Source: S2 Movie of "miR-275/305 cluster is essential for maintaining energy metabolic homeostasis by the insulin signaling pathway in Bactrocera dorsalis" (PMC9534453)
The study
The authors feed adult flies with or without dietary yeast, mutate miR-275 and miR-305 with CRISPR/Cas9, and test what these microRNAs do in energy metabolism, movement and fitness.

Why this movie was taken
It belongs to the "negative flip" test, which examines how a fly behaves when its tergum (back) faces the ground; the measured quantity is the time taken to turn over. This file shows a miR-305 mutant; companion movies show a miR-275 mutant and wild type. Adult flies of generation G4, 4-6 days old, were used in the test, mostly heterozygotes (miR-305+/-), but the caption does not give this fly's exact genotype or sex. Ordinary colour video, single panel, close-up of one whole fly on a pale surface; no fluorescent marker, so colours are natural. The paper describes filming in a 20 cm observation chamber with a video camera; whether this close-up used that setup is unsure. No clock, frame interval or scale bar is given.

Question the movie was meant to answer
How does a miR-305 mutant fly lying on its back move, and does it turn over during the recording?

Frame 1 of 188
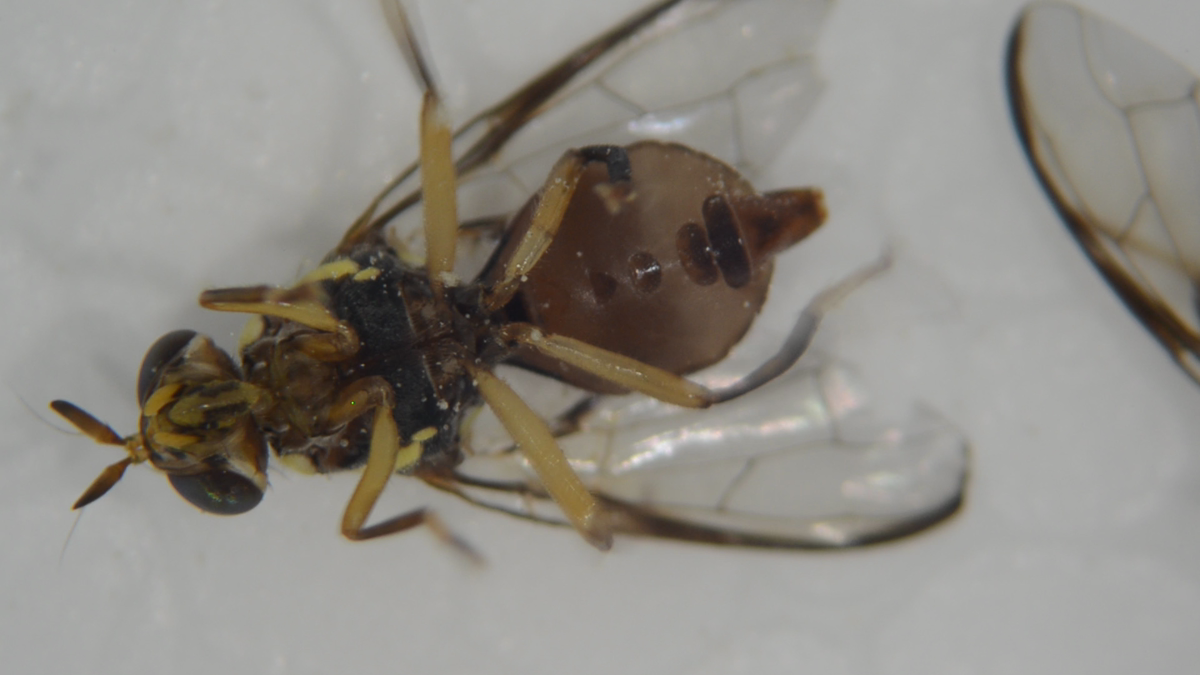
The animal is an adult oriental fruit fly lying on its back, with its head, thorax, leg bases and abdominal sternites exposed and both wings spread beneath it. The tapered, hardened tube at the abdominal tip looks like the base of an ovipositor, so this is probably a female. Her abdomen is rounded, its small sternites set apart in translucent membrane. Food, fluid, gas or eggs could fill it, and one frame cannot say which; in this species the first mature eggs appear at about day five and the load rises to day seven [PMC3646606], so a 4-6 day old female could be carrying some.

In wild-type Drosophila, an upturned adult stirs its legs and body, tries to grab the substrate, brings both hind legs forward until they grip, then lifts and tips itself over; forelegs and hind legs are needed, middle legs are not, and flies without wings still manage it [PMC6710004]. This needs leg motor neurons, coordination, muscle force and probably a steady ATP supply. The test asks whether disrupting miR-305, a small RNA that represses target mRNAs, impairs that behaviour, perhaps through energy metabolism; a bulky abdomen could also hinder rolling mechanically.

At this moment she has not righted. Her forelegs are bent beside the thorax, the middle legs reach outward, one hind leg folds over the abdomen and the other trails behind. The limbs are not all tightly curled, but a still frame cannot separate active struggling from weakness or immobility.

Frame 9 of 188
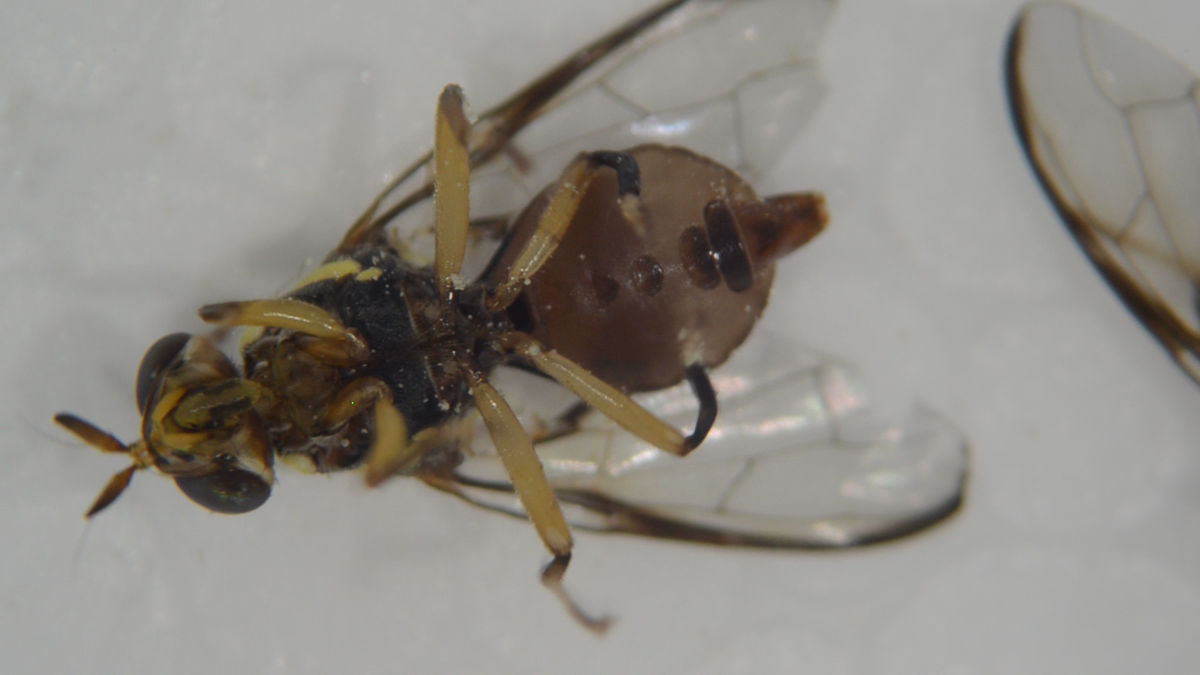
The fly is actively struggling, which settles the earlier uncertainty: she is neither immobile nor paralysed. Her right hind leg goes from extended to flexed, re-extends, and folds again with its tarsus over the abdomen. The right middle leg also swings and folds before its tibia begins to open again, and both forelegs sweep. These repeated strokes show that leg motor neurons and muscles still work, probably driven by thoracic circuits searching for a foothold.

The effort is uneven. The left middle leg folds its tibia and stays bent, while the left hind leg barely leaves its folded position. That could be a brief pause, weakness or poor coordination.

None of this becomes a roll: the sternites still face up, the wings stay spread without beating, and no tarsus visibly gains a hold that levers the body. Poor grip, insufficient force, or the splayed wings and swollen abdomen could each explain that; a miR-305 energy defect remains only one possibility.

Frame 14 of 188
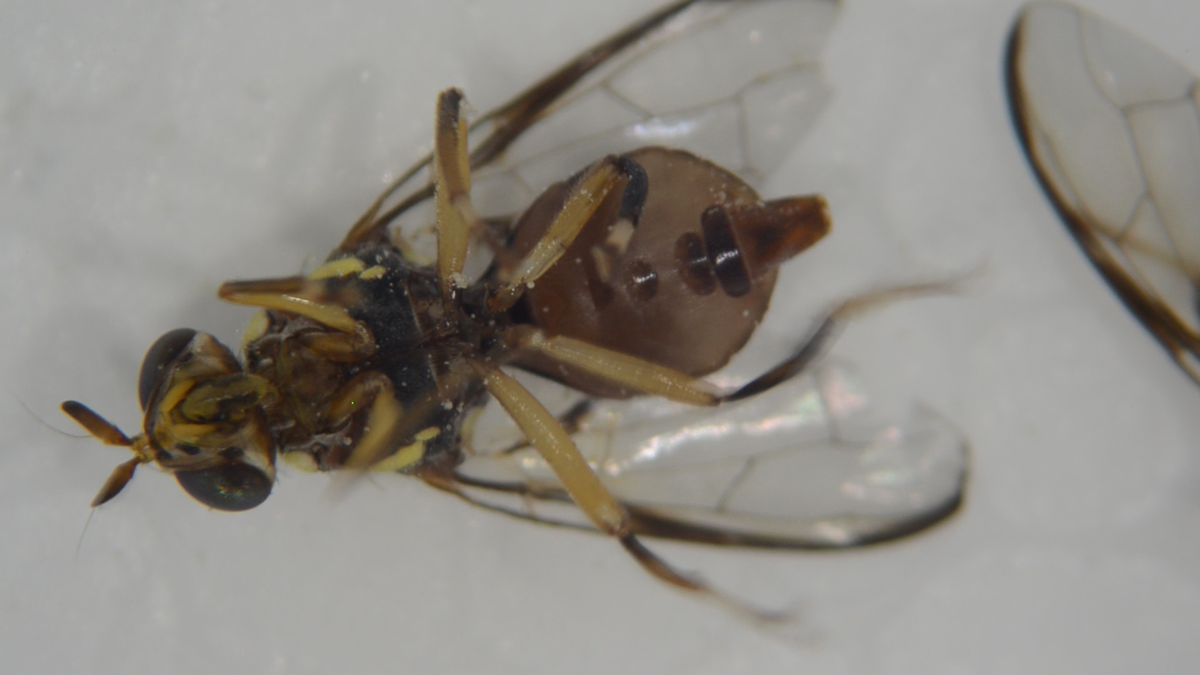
The fly now makes a fast, combined kick with her right legs, so her thoracic circuits can still recruit several legs together. The right middle leg first folds its tibia more tightly while the right hind leg stays flexed. Both then snap open almost at once, blurring within one frame, and finish extended with their femora swung rearward. The right foreleg had already swept outward and back, slightly earlier. Flexion followed by rapid extension suggests alternating flexor and extensor drive, and its speed argues against total exhaustion, though not against reduced force or stamina.

The left side remains weaker in amplitude: the middle leg mainly shifts its folded tibia and the hind leg adjusts its tarsus over the abdomen. The asymmetry therefore persists, but one-sided kicking can also be part of normal righting.

The extended right tarsi gain no evident hold, the wings do not beat, and the thorax stays ventral side up. Ineffective leverage is probably limiting her here, whatever the role of miR-305.

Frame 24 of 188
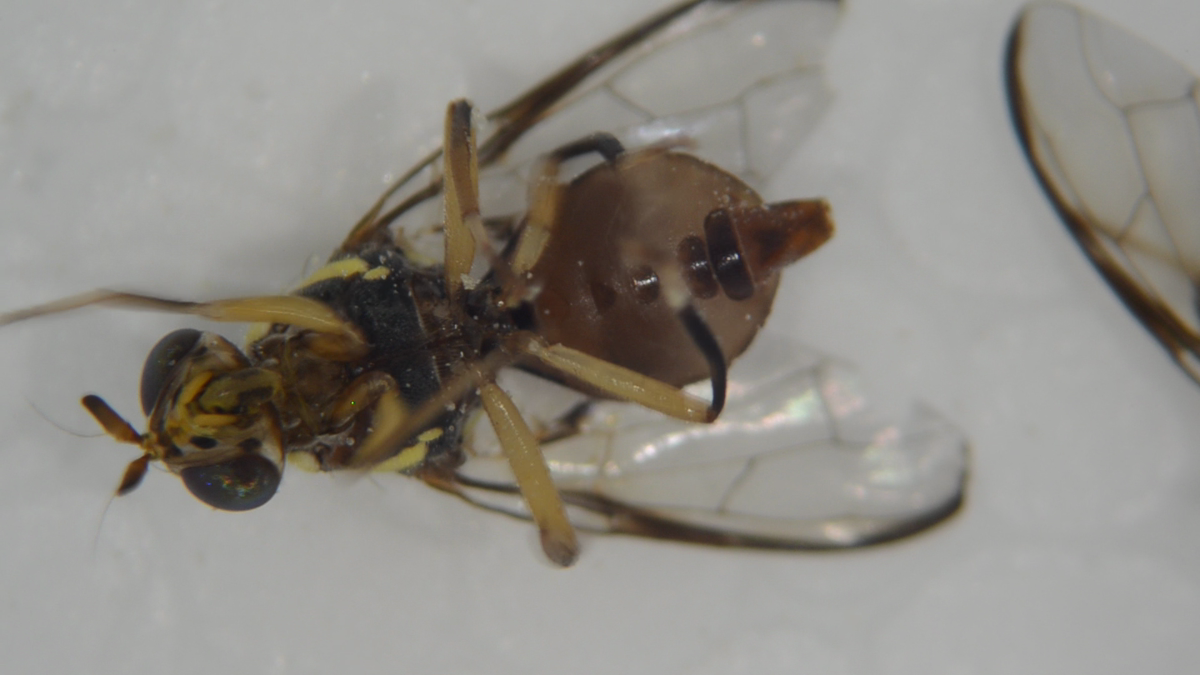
The fly keeps struggling and now recruits her left side, so the earlier left-right asymmetry weakens as evidence of a one-sided deficit. The left foreleg, long folded, straightens forward past the head, and the left hind leg swings outward from its folded pose, its tibia arching beside the abdomen. Those motor pathways therefore work; only the left middle leg stays almost unchanged, its tibia folded.

The right hind leg makes two more flexion-extension cycles, ending with tibia and tarsus folded over the abdomen. The right middle leg is often out of step: it is folded as the hind leg extends, then sweeps while the hind leg is flexed, as the foreleg also strokes. Thoracic circuits are probably driving rhythmic stepping-like searching rather than one combined kick.

Repeated fast strokes show no obvious fatigue yet, but the tarsi win no lasting purchase and the body does not roll. The unused wings leave leverage a likely limit, without identifying a miR-305 effect.

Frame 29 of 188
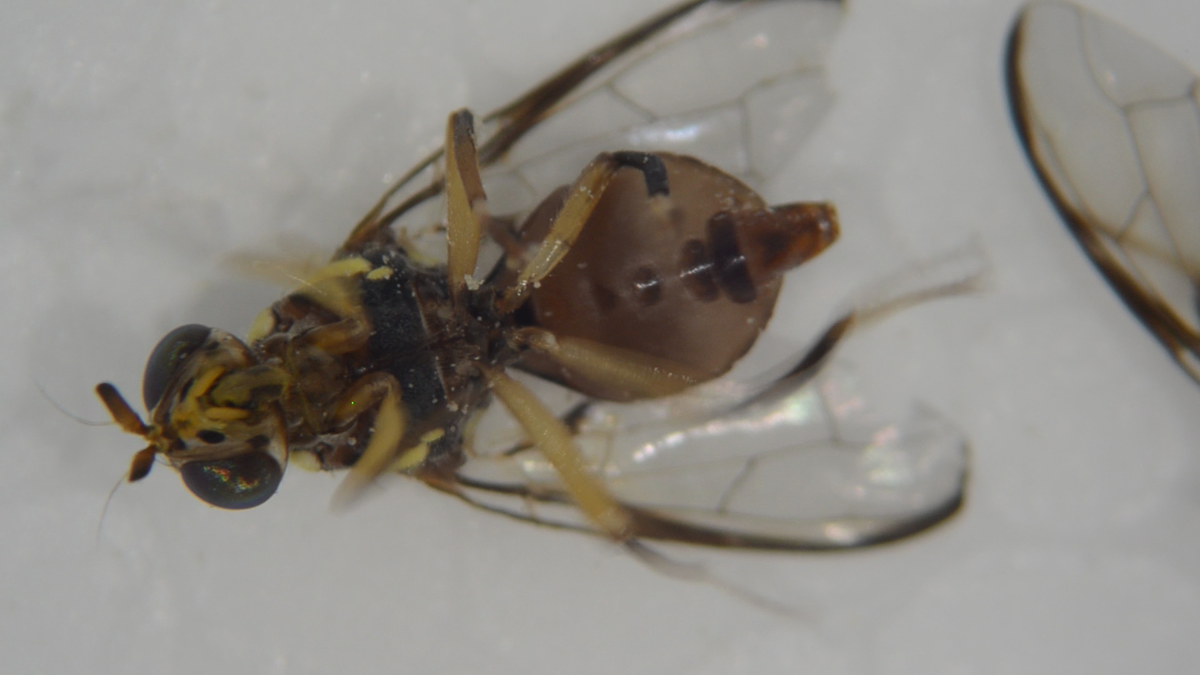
The fly's forelegs now beat in a repeating left-right alternation, strengthening the idea that thoracic circuits pattern this struggle. As the left foreleg withdraws from ahead of the head, the right foreleg sweeps outward from across the thorax. About four frames later both regain nearly their starting poses, then begin the same strokes again. Fast strokes may be missed between frames, so this is only an apparent period.

The hind legs also take opposite roles: the left tibia and tarsus draw back over the abdomen while the right leg kicks rearward. The right middle leg opens just before that kick, so the two right legs finish extended together after a short lag. Sensory feedback probably adjusts these rhythms, but it cannot be seen here.

The left middle leg remains folded, with only small shifts, and could be resting, impaired or caught. She still has not rolled: rhythm and speed persist, but no extended tarsus gains lasting purchase.

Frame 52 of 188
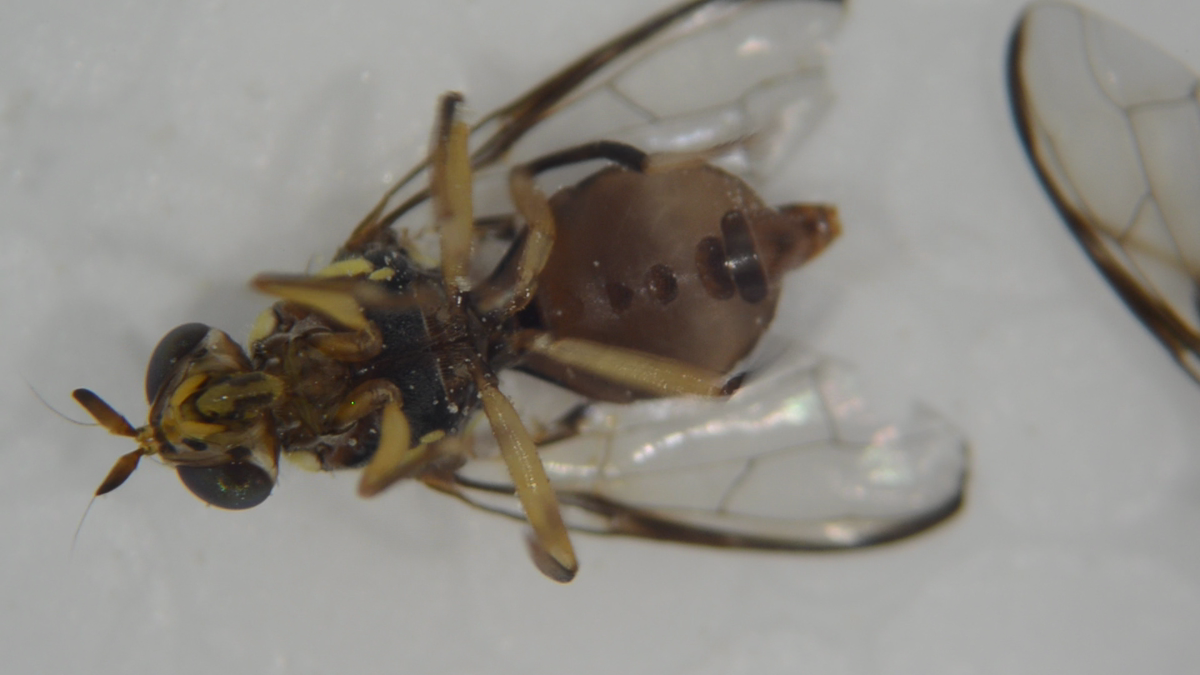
The fly now drives her left middle leg through a full tibial swing, so the leg held folded in earlier notes is neither paralysed nor caught. Its tibia flicks outward past the body, then folds inward until the tarsus reaches over the left hind leg, stays there for several frames and ends folded along its femur. All six legs have now moved actively, which argues against a fixed one-sided motor failure.

The steadiest motor is on the right. Her right hind leg kicks rearward and refolds over the abdomen six times, two to five frames apart, and the right foreleg sweeps outward with or about a frame before four of those kicks. In a tripod gait the fore and hind legs of one side also move together, so thoracic circuits may be borrowing part of the walking pattern. The right middle leg cycles too. The left foreleg stays folded through the later half, so the earlier foreleg alternation was not sustained.

At the end the left hind femur draws forward with its tibia arched beside the abdomen, while her head begins to tip back. The wings do not beat, no tarsus visibly anchors, and she remains on her back. Leg drive persists, so missing leverage still fits better than exhaustion; any miR-305 effect needs the wild-type comparison.

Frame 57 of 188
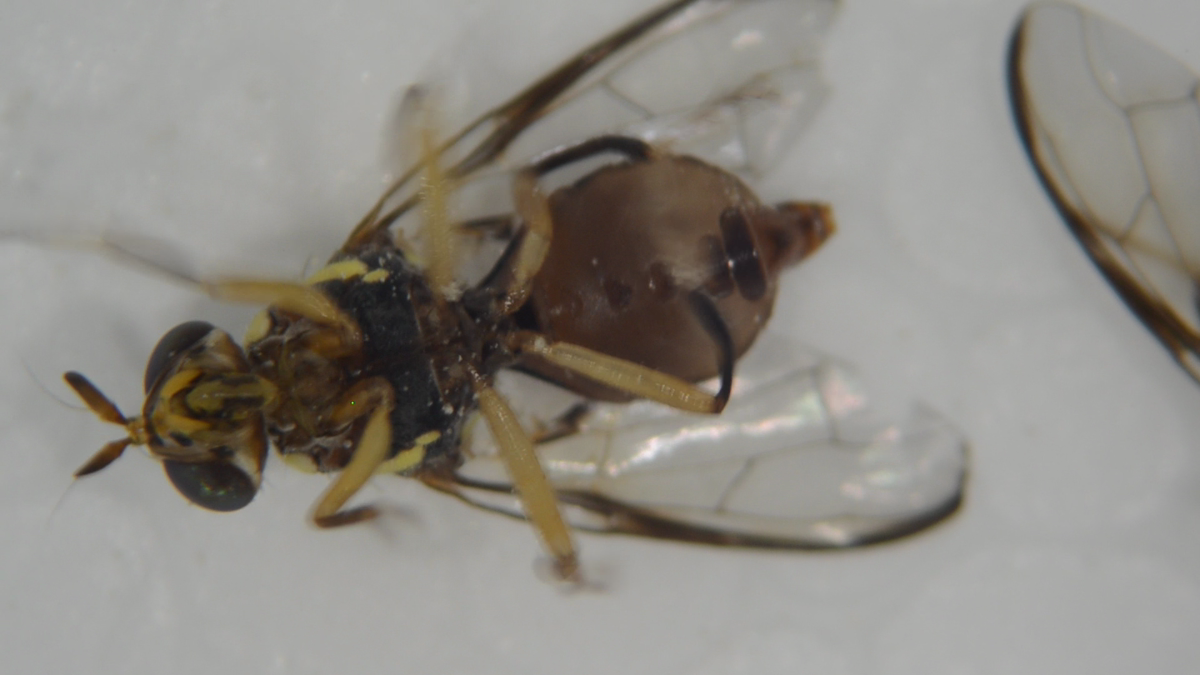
The fly recruits her trunk as well as her legs. Her head tips back with the antennae spread, the last sternites shift rearward and the ovipositor base foreshortens by nearly a fifth compared with its length just before, so the abdominal tip probably bends toward the ground. Neck and abdominal muscles are probably arching the body, which could press it against the surface to help a roll.

At the same time the left foreleg restarts and couples across the body to the right hind leg, which had never stopped kicking. The left foreleg reaches forward past the head while the right hind tibia is folded over the abdomen; it then withdraws as that hind leg kicks rearward. About four frames after the cycle began, both are back in nearly the same poses, though barely more than one cycle is visible and faster strokes may be missed.

The left middle tibia opens outward, then starts to return; the right foreleg opens and stays out, with its tarsus flicking. The left hind leg stays arched and the right middle femur hardly moves, so this is selective recruitment rather than a full walking pattern. No tarsus gains lasting hold, the wings do not beat, and she remains on her back.

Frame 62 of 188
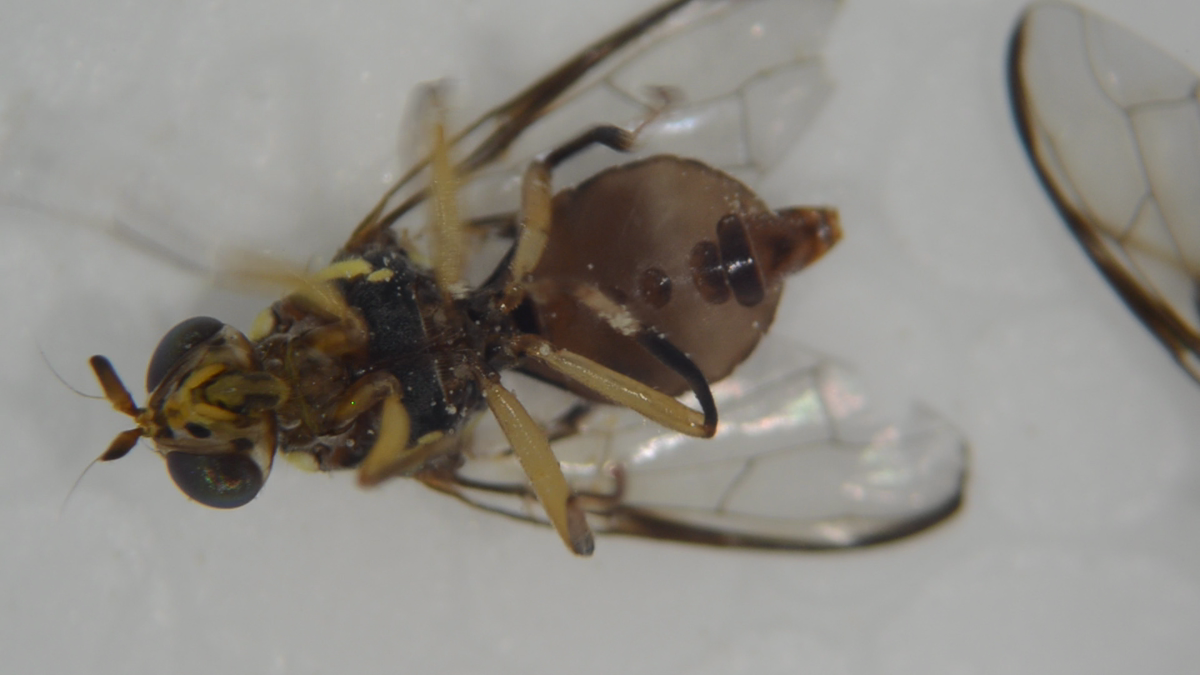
The fly releases the arch: her head swings forward again, exposing the dark facial spots, and the ovipositor base regains its full apparent length, so neck and abdominal muscles relax or reverse together. The arch lasted only about ten frames and produced no roll.

She keeps up rhythmic leg drive but shifts it to other legs, which weakens the cross-body coupling in my last note. The right hind leg does not kick rearward this time: its femur stays nearly still while its tibia and tarsus make small sweeps over the abdomen and then fold further forward. Her left foreleg meanwhile withdraws and folds, then reaches forward again about four frames after its last reach. The right foreleg extends as the left one folds, then draws in, so foreleg alternation has returned.

The left middle leg now joins in, flexing, straightening fully outward, then starting to fold as the cycle repeats. Thoracic circuits probably contain semi-independent leg oscillators that couple and uncouple. The strokes remain fast, but the tarsi mostly sweep through air, the wings stay still, and she has not rolled.

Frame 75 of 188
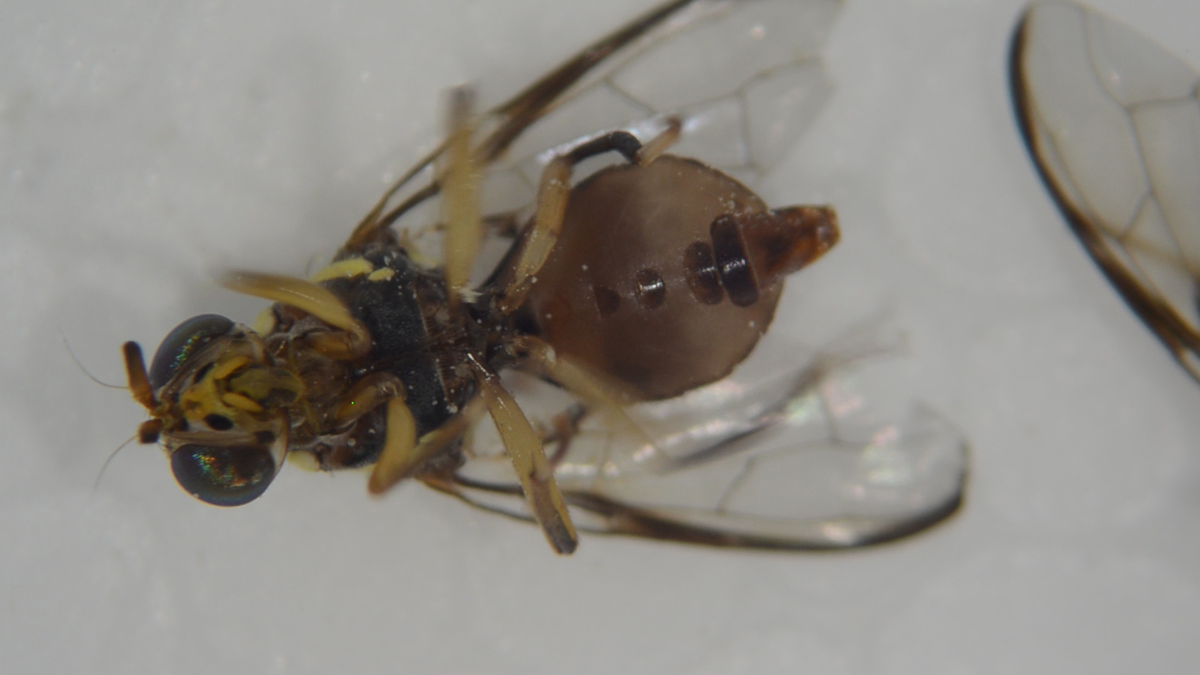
The fly's left foreleg and middle leg start in step and then drift apart. Both fold and then reach out almost together, but the foreleg next makes a quick extra sweep before the middle leg opens again, and by the end the middle leg is already folding as the foreleg reaches. The middle leg straightens about every six frames, while the later foreleg strokes come about four frames apart, so each leg probably runs on its own thoracic oscillator rather than being locked to its neighbour.

The right hind leg couples again to the left foreleg, but with different timing. After a partial opening and refolding, it twice extends from over the abdomen as that foreleg reaches forward, with the final kick the larger and faster one. Earlier it kicked as the foreleg withdrew, so the thoracic circuits probably allow flexible phase rather than one fixed cross-body link. Fast strokes could be missed between frames.

The left hind leg briefly straightens, then arches again, and the head flexes further forward, probably through neck muscles. The right middle femur barely moves. Drive shows no clear decline, yet no tarsus anchors, the wings do not beat, and she remains on her back.

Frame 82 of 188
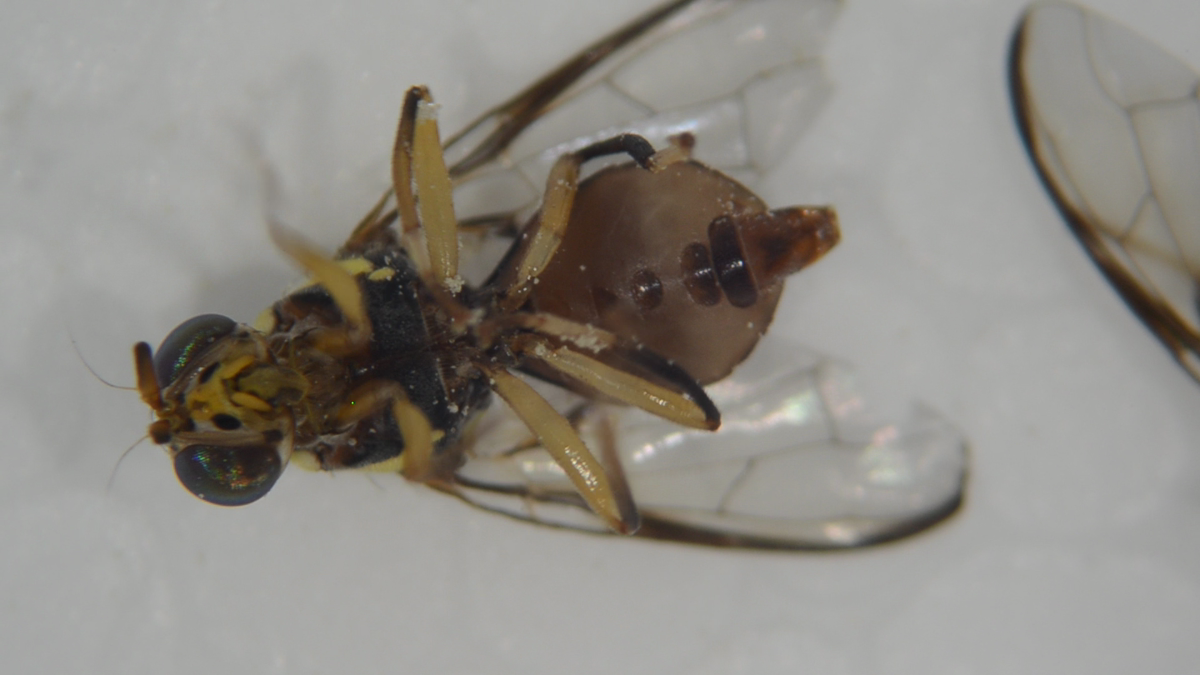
The fly narrows her struggle to fewer legs: three keep sweeping while others settle into flexed holds, so the couplings in my last note do not last. Her right hind leg finishes its kick, swings the tibia back over the abdomen, and stays folded with only small tarsal movements. The left middle leg likewise folds its tibia beside the femur and holds, while the left foreleg withdraws, reaches forward again about four frames after its last reach, then sweeps back. That recurring interval supports a foreleg rhythm that can run without its former partners, probably from its own thoracic oscillator.

The right middle femur, nearly still before, now makes a fast swing and returns further rearward. The right foreleg flicks outward as the left one reaches, so the forelegs briefly act together rather than alternating.

The held legs could reflect a pause, postural flexion or early fatigue; the fast strokes elsewhere argue against general exhaustion. No tarsus anchors, the wings stay still, and she remains on her back.

